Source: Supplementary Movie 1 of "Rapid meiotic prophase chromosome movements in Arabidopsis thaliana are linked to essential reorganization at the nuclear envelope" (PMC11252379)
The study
The authors film intact, dissected Arabidopsis anthers (male reproductive organs) by 3D confocal time-lapse microscopy and track centromeres during meiotic prophase I, in wild type and in meiotic mutants.

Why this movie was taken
It introduces the live-imaging and tracking method on a whole anther region holding both meiocytes and somatic tissue. The anther is wild type and expresses GFP-CENH3 (green, centromeres of all cells) and REC8-RFP (magenta, which marks meiocyte nuclei). Magenta along the anther edge is background fluorescence from chloroplasts of somatic cells. One field is shown; the first frame is the fluorescence overlay and the last shows reconstructed centromere tracks, coloured by elapsed time (purple/blue early, red late). How the file passes from one to the other is not stated. The acquisition lasted 723 s (printed clock 0:00:00 to 0:12:02.896); the frame interval and exact prophase stage are not given for this movie. Scale bar 20 µm according to the movie legend (the related figure says 30 µm).

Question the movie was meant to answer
How do centromeres move over about 12 min in meiocytes and in the somatic cells of the same anther?

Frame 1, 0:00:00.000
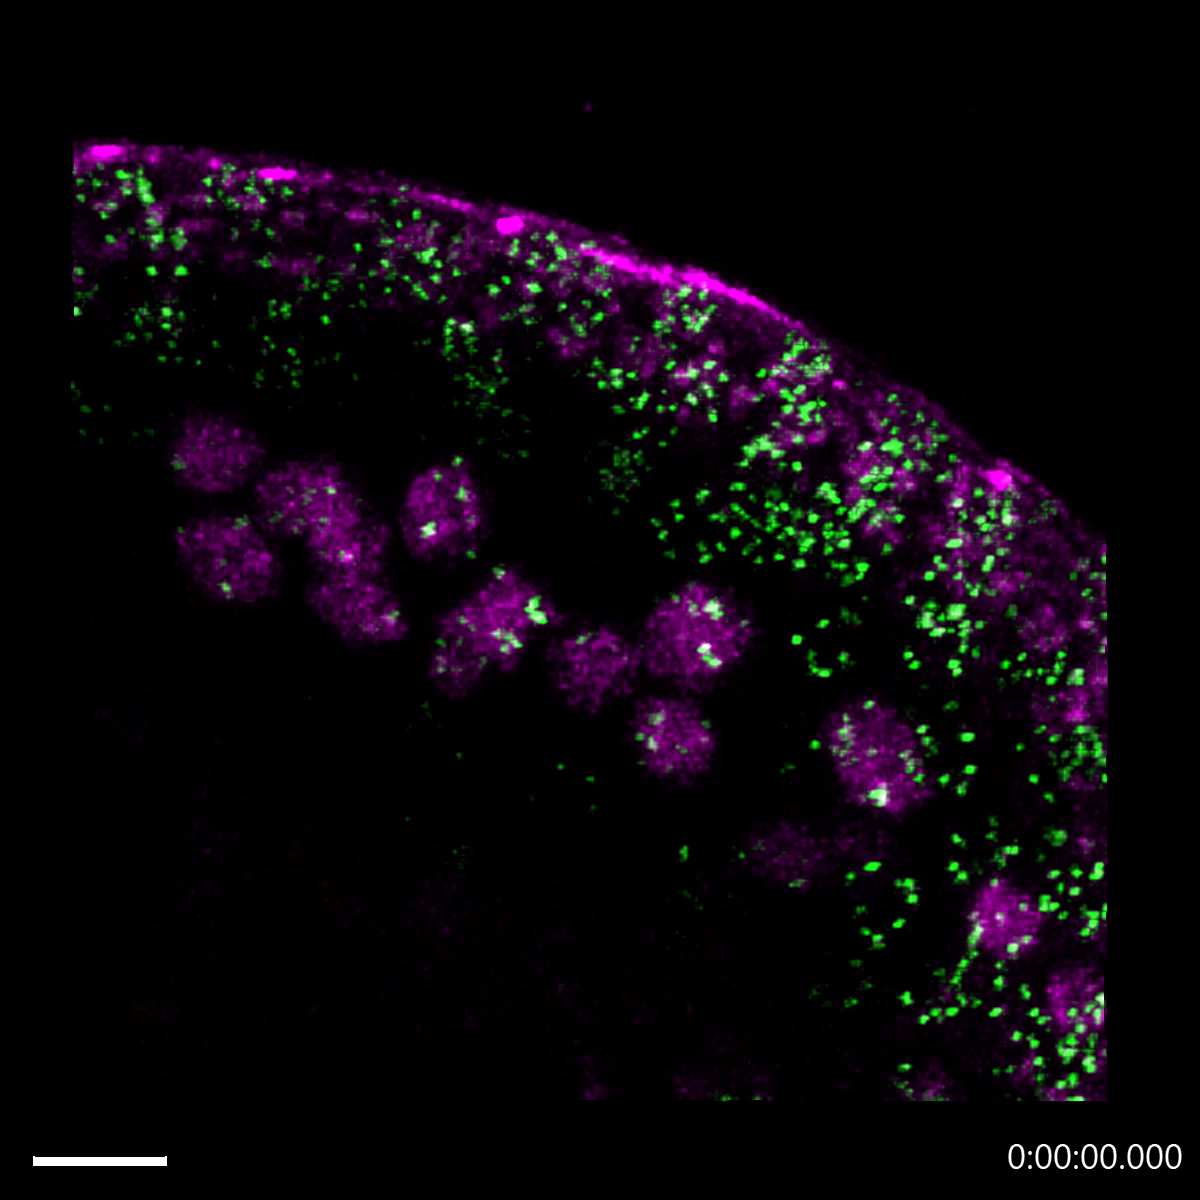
The anther wall's somatic cells surround a group of meiocytes, the cells that will undergo meiosis to form haploid spores. In each nucleus GFP-CENH3 replaces histone H3 at centromeres, so each focus marks one centromere or several lying close together; Arabidopsis has ten chromosomes. REC8-RFP labels the meiotic cohesin that holds sister chromatids together and is made only in meiocytes (PMC6559805), which identifies them.

In prophase I, homologous chromosomes must find each other, pair and recombine. In mammals, SUN-domain proteins in the nuclear envelope couple chromosome ends to dynein outside the nucleus (PMC10071310), and in yeast, rapid movement needs a similar telomere-SUN connection to the cytoskeleton (PMC4093829). Arabidopsis mutants lacking SUN1 and SUN2 have synapsis and recombination defects (cited in PMC6279386). Centromeres may therefore report the stirring second-hand, through the chromosome arms. Tracking them in both cell types asks whether such motion is peculiar to meiocytes, with the somatic cells as a control in the same tissue.

At this moment about a dozen nuclei carry REC8, so their cells have entered the meiotic programme. They hold few CENH3 foci, some merged into bright patches near the nuclear edge, as expected if centromeres associate or lie at the envelope, although overlap in depth could mimic both. REC8 looks diffuse, and no axes are resolved that would fix the substage. Wall nuclei lack distinct REC8 and show many scattered foci. A single time point cannot yet reveal movement.

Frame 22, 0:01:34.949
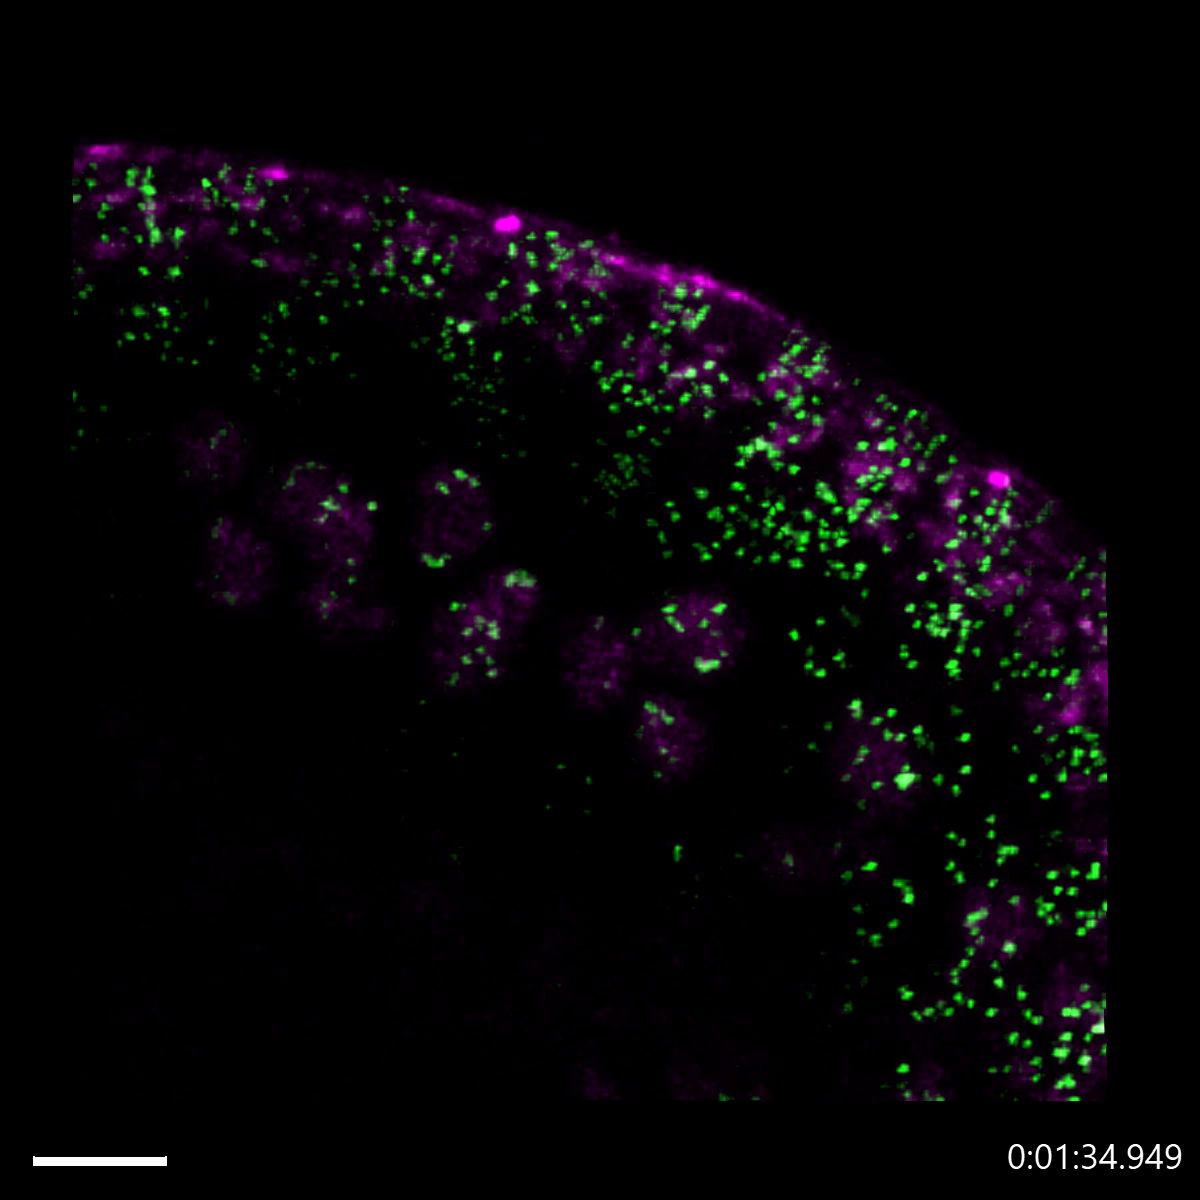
The meiocytes are stirring their chromosomes: within about 95 s their CENH3 foci have changed places inside nuclei that shift only slightly, while most somatic foci in the wall keep their arrangement. That contrast argues against tissue drift. In the isolated meiocyte nearest the wall, the bright patch at one side of the nucleus gives way within about 45 s to foci mostly at the opposite side, and foci now lie at both ends. Because the foci change spacing as well as position, rigid rotation of the nucleus cannot be the whole explanation, though it may contribute, as may movement in depth. Neighbouring meiocytes also rearrange, each differently, so each nucleus seems to be driven separately. Pulling through the nuclear envelope probably drives this, but neither envelope nor cytoskeleton is labelled.

REC8-RFP dims in all meiocytes together while CENH3 persists, which suggests photobleaching rather than cohesin loss.

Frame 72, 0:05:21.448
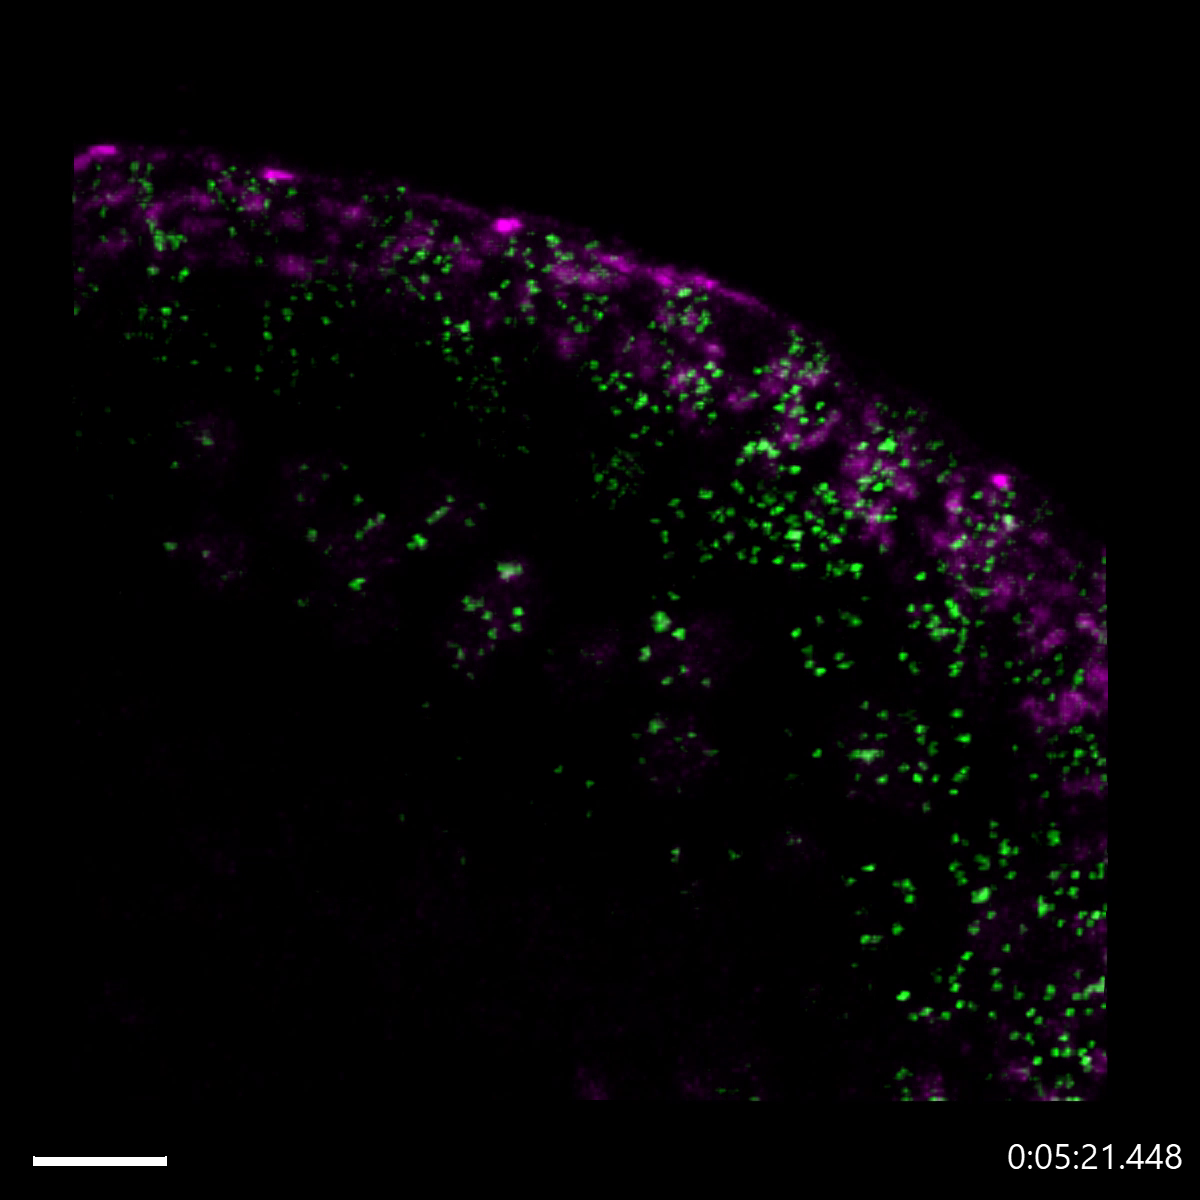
The meiocytes keep stirring their chromosomes for almost four more minutes without settling, so the motion is sustained rather than a brief burst. In the upper of two adjacent meiocytes midway along the group, bright CENH3 patches occupy the lower edge, then several sides, then mainly one flank, with a new arrangement at each roughly 40 s look. This resembles repeated redirection more than steady travel to one pole. The meiocyte beside the side wall holds its brightest patch near one edge for over three minutes before it weakens, so cells or centromere groups differ in mobility. Somatic nuclei with rings or arcs of foci keep those patterns throughout.

Two meiocytes now show foci in short rows. In the isolated meiocyte the row has lasted about 20 s, too long for a streak made during one scan, so its centromeres are either associated or aligned by chance. The neighbour's row has only just appeared and could be any of these.

REC8-RFP fades further while wall autofluorescence stays strong, supporting bleaching. Such stirring probably helps homologues meet, and in Arabidopsis it helps release interlocked chromosomes (PMC6279386), but pairing is not visible here.

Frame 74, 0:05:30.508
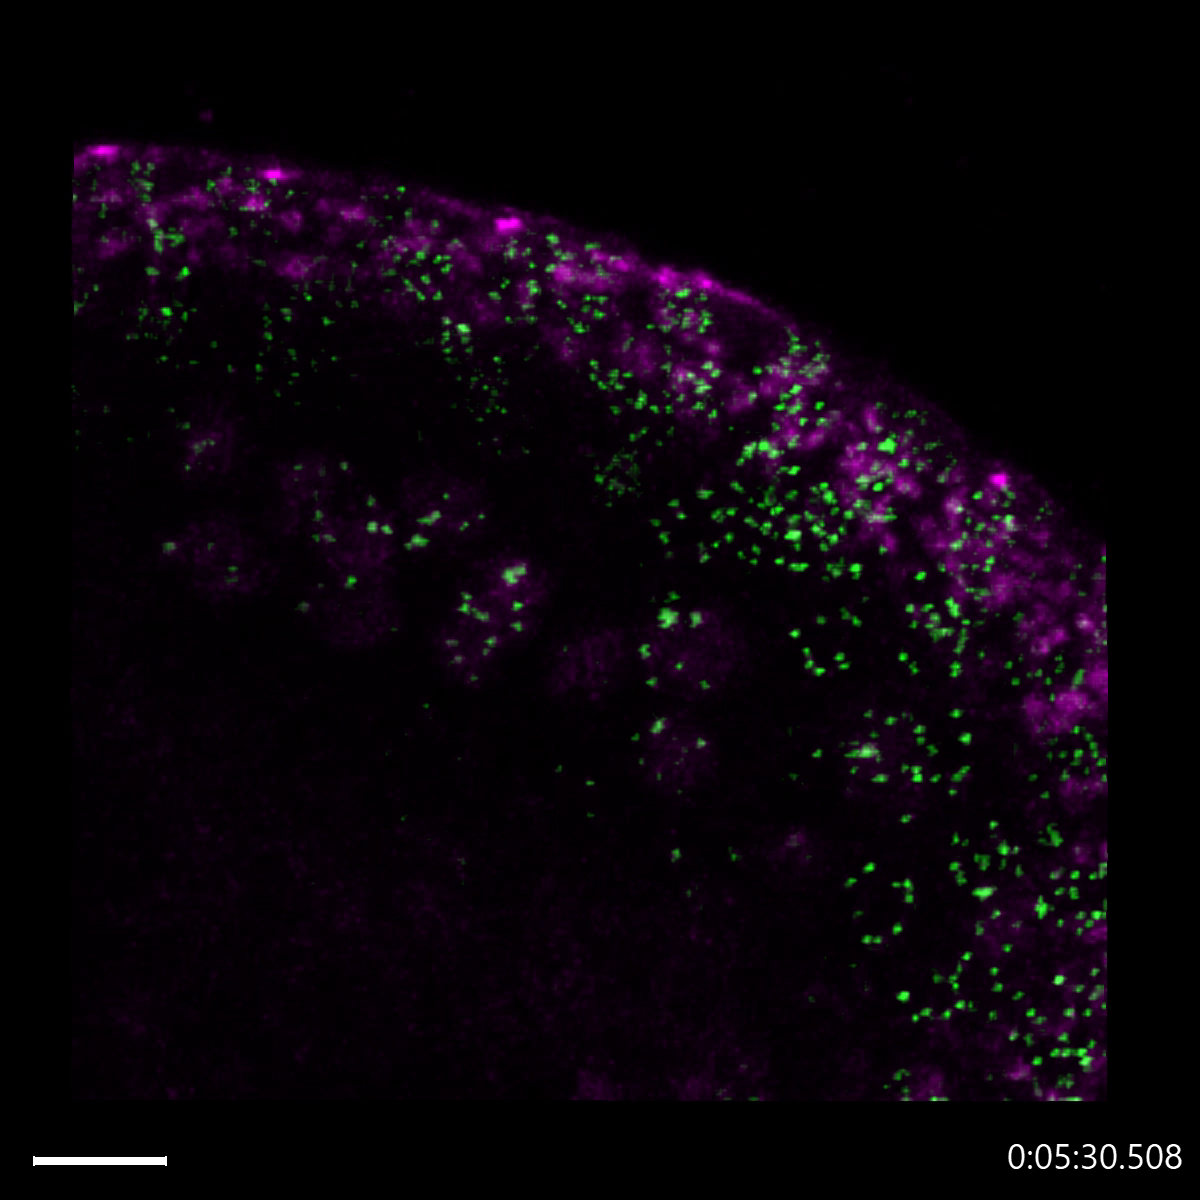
The meiocytes move some centromeres within seconds while others in the same nucleus stay put. In the upper of the two adjacent meiocytes midway along the group, part of the bright CENH3 patch on one flank separates within about 5 s and then sits along the nearby edge, a few micrometres away if it is the same focus. CENH3 foci at the opposite end hardly shift. This points to local pulling on individual chromosomes or small groups, beyond any whole-nucleus rotation. Somatic nuclei keep their rings of foci over the same 9 s.

In the neighbour of the isolated meiocyte, the row of foci breaks at once into separate spots, so it was a passing alignment or a scanning streak. The isolated meiocyte's longer-lived row shortens but partly persists, as a loose association of centromeres might.

REC8-RFP brightens abruptly together with wall autofluorescence and empty background, by similar amounts in each, so detection or display has changed. No new cohesin need be invoked, and the steady fading before this jump still fits bleaching.

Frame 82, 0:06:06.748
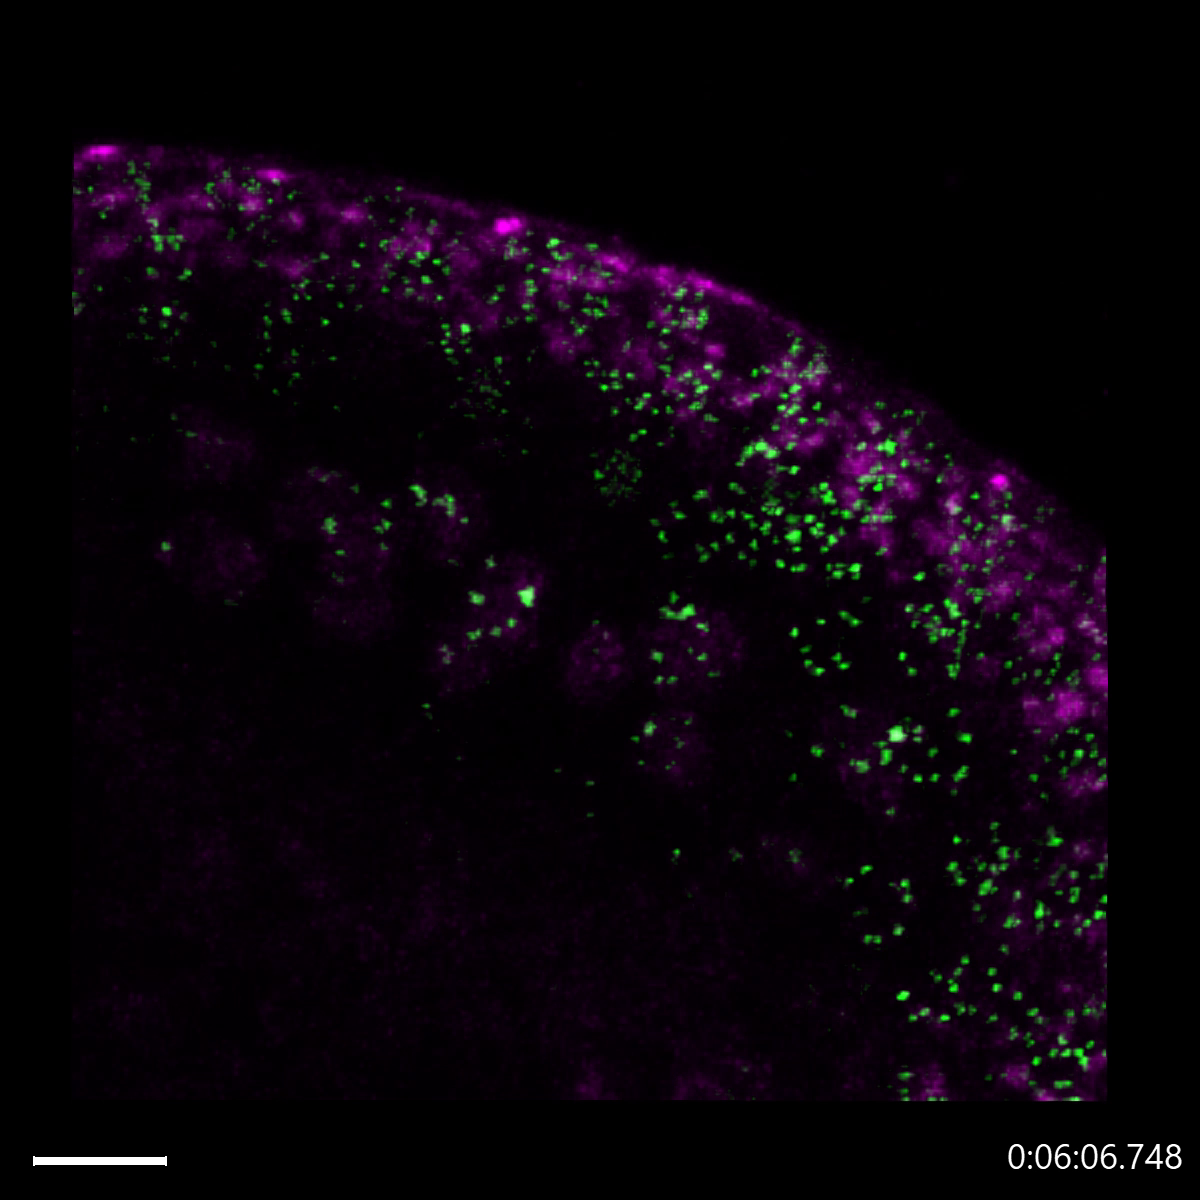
The meiocytes are now making directed centromere runs along the nuclear edge as well as shuffling foci. In the elongated REC8 nucleus at the middle of the group, the brightest CENH3 patch slides one way along the flank, covering about a third of a meiocyte nucleus's width in 36 s. The speed is about 0.1 µm/s if the scale bar is 20 µm, but a close-up movie of this same recording implies a 10 µm bar, which would halve it. Other foci in this nucleus shift from a scatter into a loose diagonal. That persistence suggests sustained pulling on a cluster linked to the envelope, although nuclear rotation could contribute.

In the meiocyte beside the side wall, the bright patch shifts nearly half a nuclear width toward the wall, mostly within the first 15 to 20 s. This cell earlier looked sluggish, so mobility varies with time, not just between cells. The next meiocyte inward keeps its patch near one edge while the foci within it merge and spread. Somatic rings remain fixed.

REC8-RFP dims and recovers repeatedly along with the background, so its flicker reports no change in cohesin.

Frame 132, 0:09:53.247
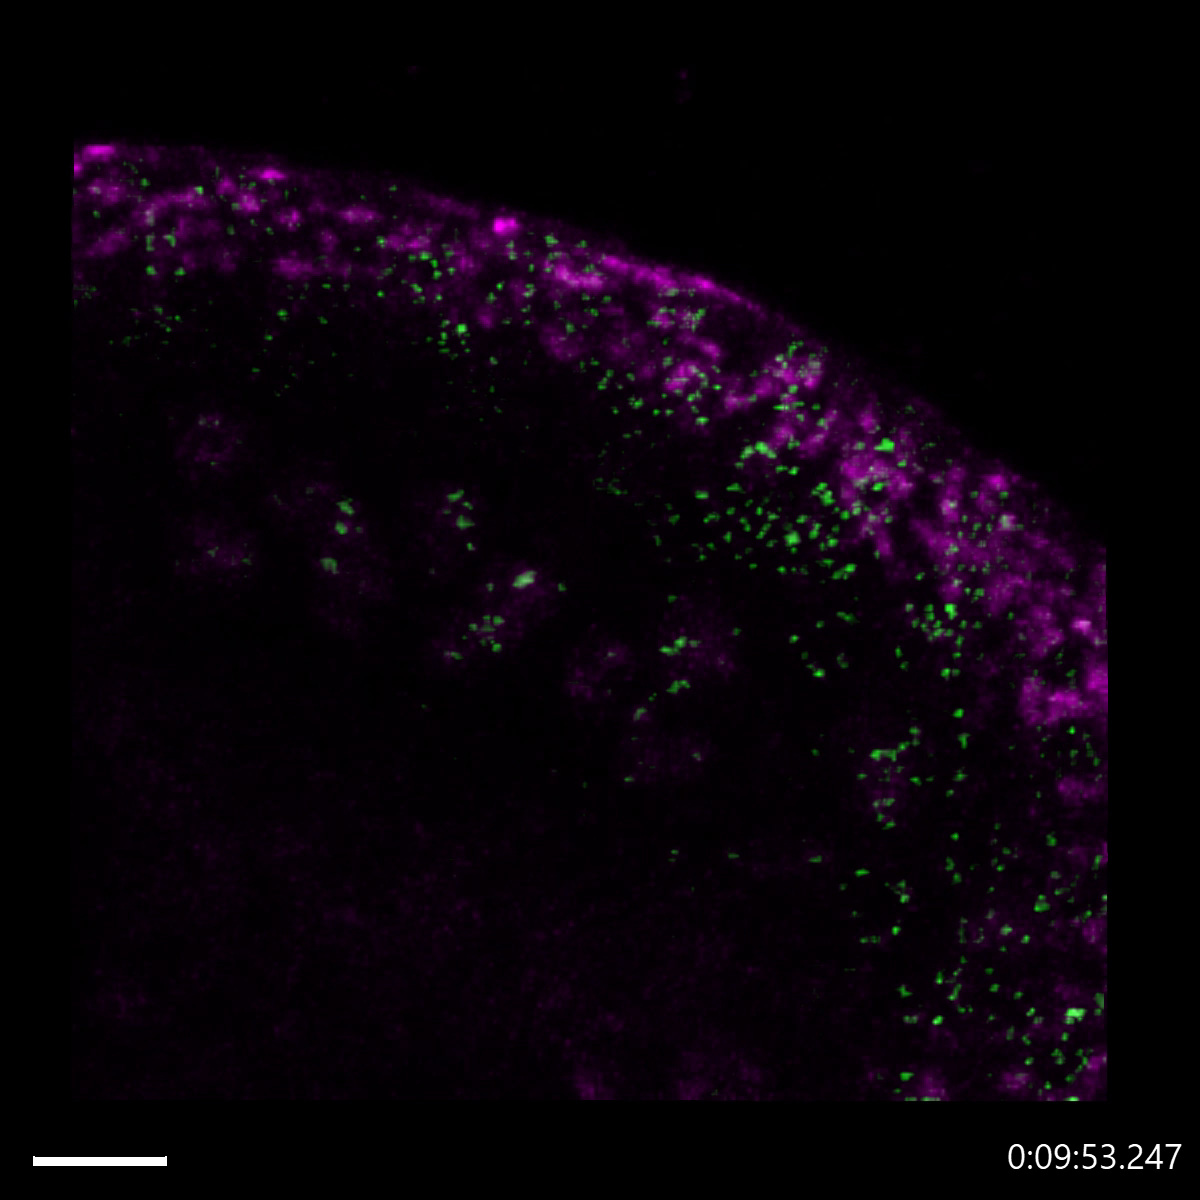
The meiocytes keep stirring their centromeres almost ten minutes into the recording, and the runs reverse. In the elongated REC8 nucleus at the middle of the group, the brightest CENH3 patch crosses to the opposite flank in roughly 75 s (about 2.5 or 5 µm with a 10 or 20 µm bar), stays there for over a minute, then appears back near its starting flank by the end. If it is the same cluster, pulling alternates in direction rather than gathering centromeres at one pole. The remaining foci regroup differently around it, so nuclear rocking alone cannot explain this.

Beside the side wall, the meiocyte's large patch breaks into smaller foci between about 6:43 and 7:24 and has not clearly re-formed by the end, suggesting that some associations are temporary, although movement in depth could also separate them. The upper of the adjacent meiocytes repeatedly changes between clusters and rows.

Somatic foci largely keep their positions while dimming. CENH3 weakens in both cell types, so bleaching or slight focal drift is likelier than centromeres losing CENH3.

